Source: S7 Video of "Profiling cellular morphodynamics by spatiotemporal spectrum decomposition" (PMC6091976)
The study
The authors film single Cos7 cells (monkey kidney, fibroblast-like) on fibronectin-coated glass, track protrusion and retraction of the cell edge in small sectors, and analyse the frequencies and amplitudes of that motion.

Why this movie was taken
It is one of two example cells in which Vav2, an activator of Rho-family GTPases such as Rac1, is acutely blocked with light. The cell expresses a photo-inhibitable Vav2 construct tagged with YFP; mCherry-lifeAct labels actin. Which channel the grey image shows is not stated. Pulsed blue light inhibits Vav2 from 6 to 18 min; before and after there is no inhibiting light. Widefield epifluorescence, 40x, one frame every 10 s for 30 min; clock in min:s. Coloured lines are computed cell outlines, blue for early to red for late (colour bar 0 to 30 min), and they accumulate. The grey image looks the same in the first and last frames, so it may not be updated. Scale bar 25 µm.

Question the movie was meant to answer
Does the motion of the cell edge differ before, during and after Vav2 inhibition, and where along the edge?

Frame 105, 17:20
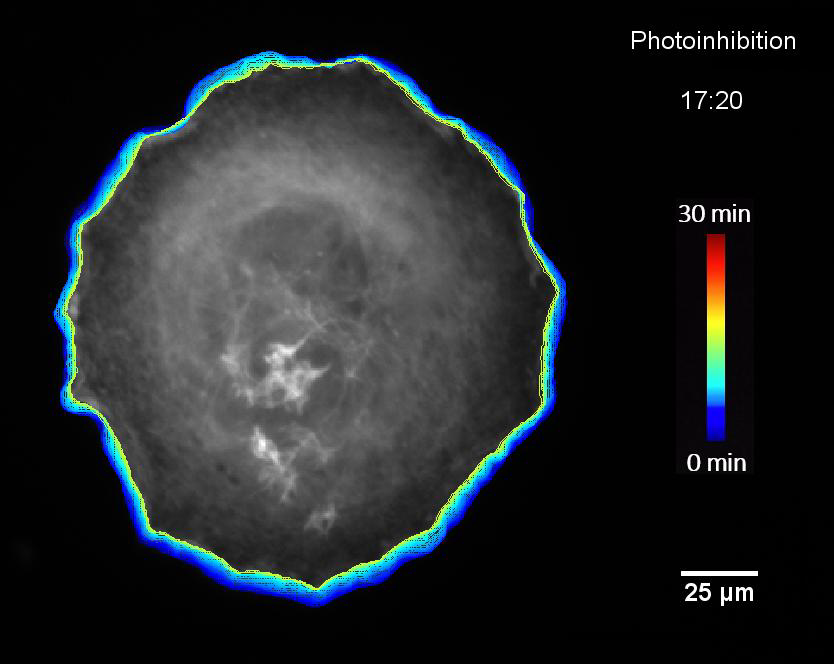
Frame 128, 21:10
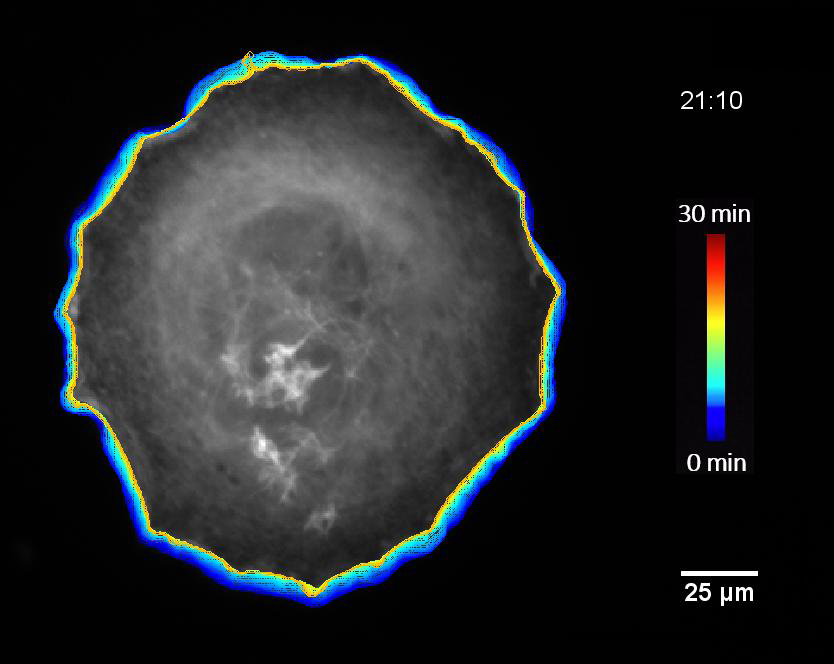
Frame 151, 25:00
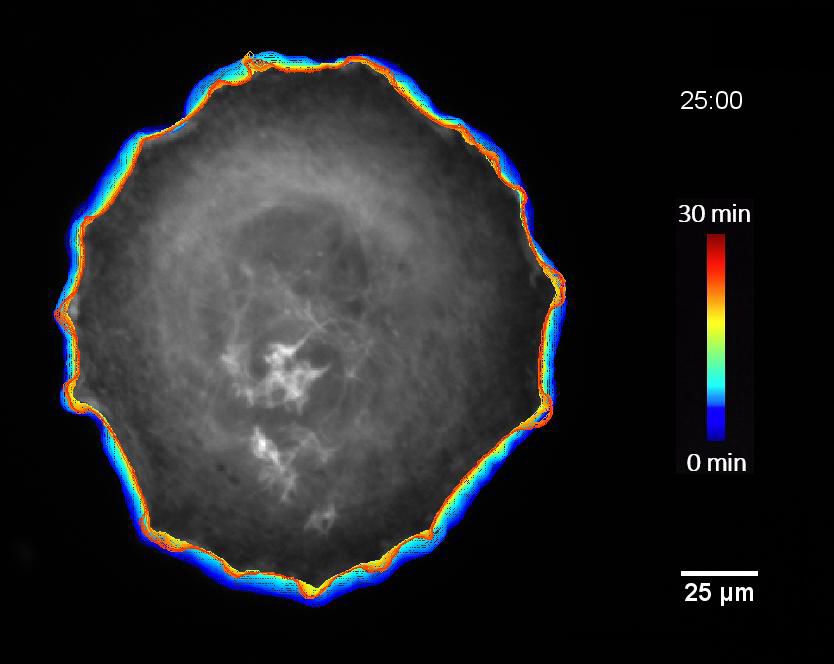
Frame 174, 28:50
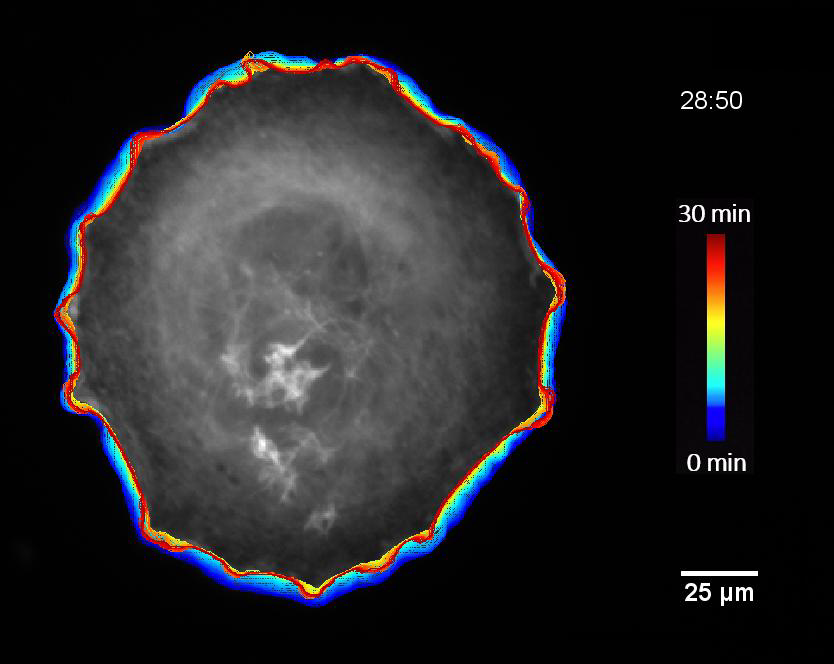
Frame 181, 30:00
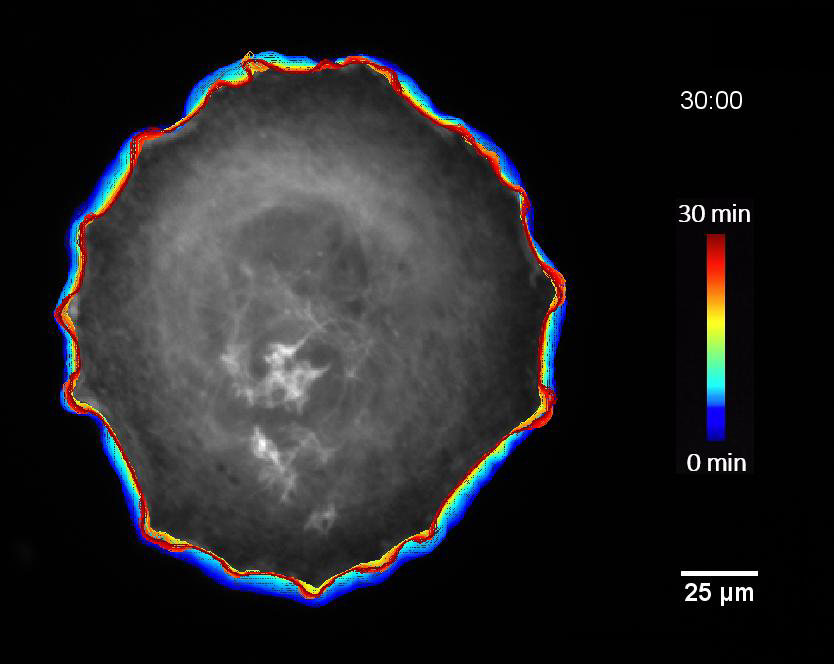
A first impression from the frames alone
After the light, protrusion resumes almost only at convex corners while the neighbouring flanks keep receding. Seen: both right-hand corners swing outward by about 2 to 3 µm after about 21:20, and other corners follow. The right flank, lower right span and upper left flank stay at, or creep to, their innermost positions. These corners had retreated with the rest during the light, so they are not simply fixed anchors. Known: convex, adhesion-rich corners favour lamellipodia in cells on micropatterns. Inference: when Vav2 is scarce or recovering, Rac-driven assembly may cross its threshold only where adhesions or curvature help, which makes GEF demand depend on geometry. The background asks where along the edge motion differs, and this is a specific answer.

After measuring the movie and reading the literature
Edge regrows at some corners after light ends
In one cell of the two filmed, after the Vav2-blocking light is switched off the shrunken edge pushes out again mainly at some of its outward corners while many stretches between them stay back; the other light-treated cell does the opposite.

One cell shows this, and the one comparable cell does not. That comes first, because the first reader's idea about Vav2 needs repetition, a light-only control and a Rac or adhesion signal. The repetition went against it and the other two do not exist in this paper.

What is seen is clear. While Vav2 is blocked, this round Cos7 cell withdraws by about 3 µm and its edge becomes scalloped. After light-off little moves for some 3 min. Between about 21 and 24 min, parts of the edge push out: 7 of 16 convex vertices advance more than 1 µm, against 1 of 16 hollows between them. The five named corners gain 1.0-2.7 µm while the three named flanks lose 0.3-0.6 µm. Displacement follows curvature with r = 0.50, beyond any of 1000 circular shifts, and does so with an earlier outline as reference. The paper's raw snapshots show the same pointed corners, so the drawn outlines do not mislead.

The limits matter. Nine of 16 vertices stay below 1 µm. About a quarter of the strong advance lies outside the more convex 40% of the edge. The link to curvature lasts some 6 min and reverses by 28-30 min. It was negative early in the light, so corners had been withdrawing faster then, although net retreat over the whole light period is unrelated to curvature and does not predict recovery.

In S6, under the same protocol, 14 of 17 vertices and 16 of 17 hollows advance, the hollows further; the sign is negative even without its mistracked spike. Two uninhibited cells, S3 and S1, are also negative in every window measured. So the burst in S7 is not what undisturbed edges do, but returning Vav2 does not by itself confine protrusion to corners.

My explanation is inference: adhesions at vertices and tension in the arcs favour corners as protrusion restarts. Corner preference is known for fibroblasts on square islands, where paxillin is needed, and for lamellipodia at convex epithelial edges. A cell-specific accident remains quite possible.

The paper pictures the corners but reports only brief return of active regimens along the entire perimeter. Fig 3 covers frequencies before and during light. What remains new is small: one unpatterned cell, for some minutes, recovering from Vav2 inhibition at part of its corners.

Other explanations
(1) Cell-specific behaviour at chance or persistent sites, with corners incidental: about 30%. For: one cell, 9 of 16 corners idle, burst soon reverses, S6 opposite. Against: circular-shift test; neither earlier motion nor first-frame edge brightness (r = 0.04) predicts the sites.
(2) GEF demand depends on geometry, as the first reader proposed: about 8%. For: timing after light-off. Against: S6, same protocol, opposite sign; no molecular readout; no light-only control.
(3) Rebound of the parts that withdrew fastest early in the light: about 7%. For: convex parts withdrew faster at 8-10 min (r = -0.42). Against: net retreat 6-18 min does not predict recovery (r = 0.01).
(4) Arc contraction alone makes corners stand out: about 3%. Flanks do recede 0.3-0.6 µm, but corners truly move out 1-2.7 µm in image coordinates.
(5) Drift, outline error or static background: about 2%. Opposite corners move out together; raw images in Fig 6a agree.
(6) Ordinary fluctuation: not favoured. Uninhibited S3 (r = -0.11 to -0.59) and S1 (-0.11 to -0.25) are negative in every window measured.

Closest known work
Nearest, opened: PMC3237434. Fibroblasts on square islands given PDGF protrude all round at 5-10 min, then confine Rac activity and lamellipodia to corners by 15-30 min; paxillin is needed. Same: corners over sides. Differs: imposed shape and PDGF, not release of a GEF from inhibition. Opened: PMC12527913. MDCK cells at gap edges form lamellipodia more at convex than concave edges, with focal adhesions perpendicular at convex edges. Same sign; differs in being a multicellular, patterned edge. Abstract only: PMC4029798 (reversible lamellipodia with photoactivated Rac1) and PMC3305346 (high-curvature waves in amoebae). Left as new: only that one unpatterned Cos7 cell shows this preference briefly after Vav2 photo-inhibition. Seven searches found no paper plotting such recovery against curvature; the original construct paper was not found.

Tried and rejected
Drift or outline error (opposite corners move out together; raw Fig 6a). Pre-light hot spots, depth of retreat and first-frame edge brightness as predictors. Noise from using the same outline for curvature and displacement: frame 90 curvature agrees. S6's spike as cause of its opposite sign: still -0.37 without it, though the S6 outline was mistracked there. My own statement that retreat is unrelated to curvature: true of the net 6-18 min movement (r = 0.02), but by quintile both extremes withdrew less (-2.3 and -2.5 against about -3.3 µm) and convex parts withdrew faster at 8-10 min. In S6 convex parts withdrew most during light (-12.2 against -3.2 µm), so it differs there too. S1 moves far and a radial outline cannot follow its folds or fine tail, so its values are rough.

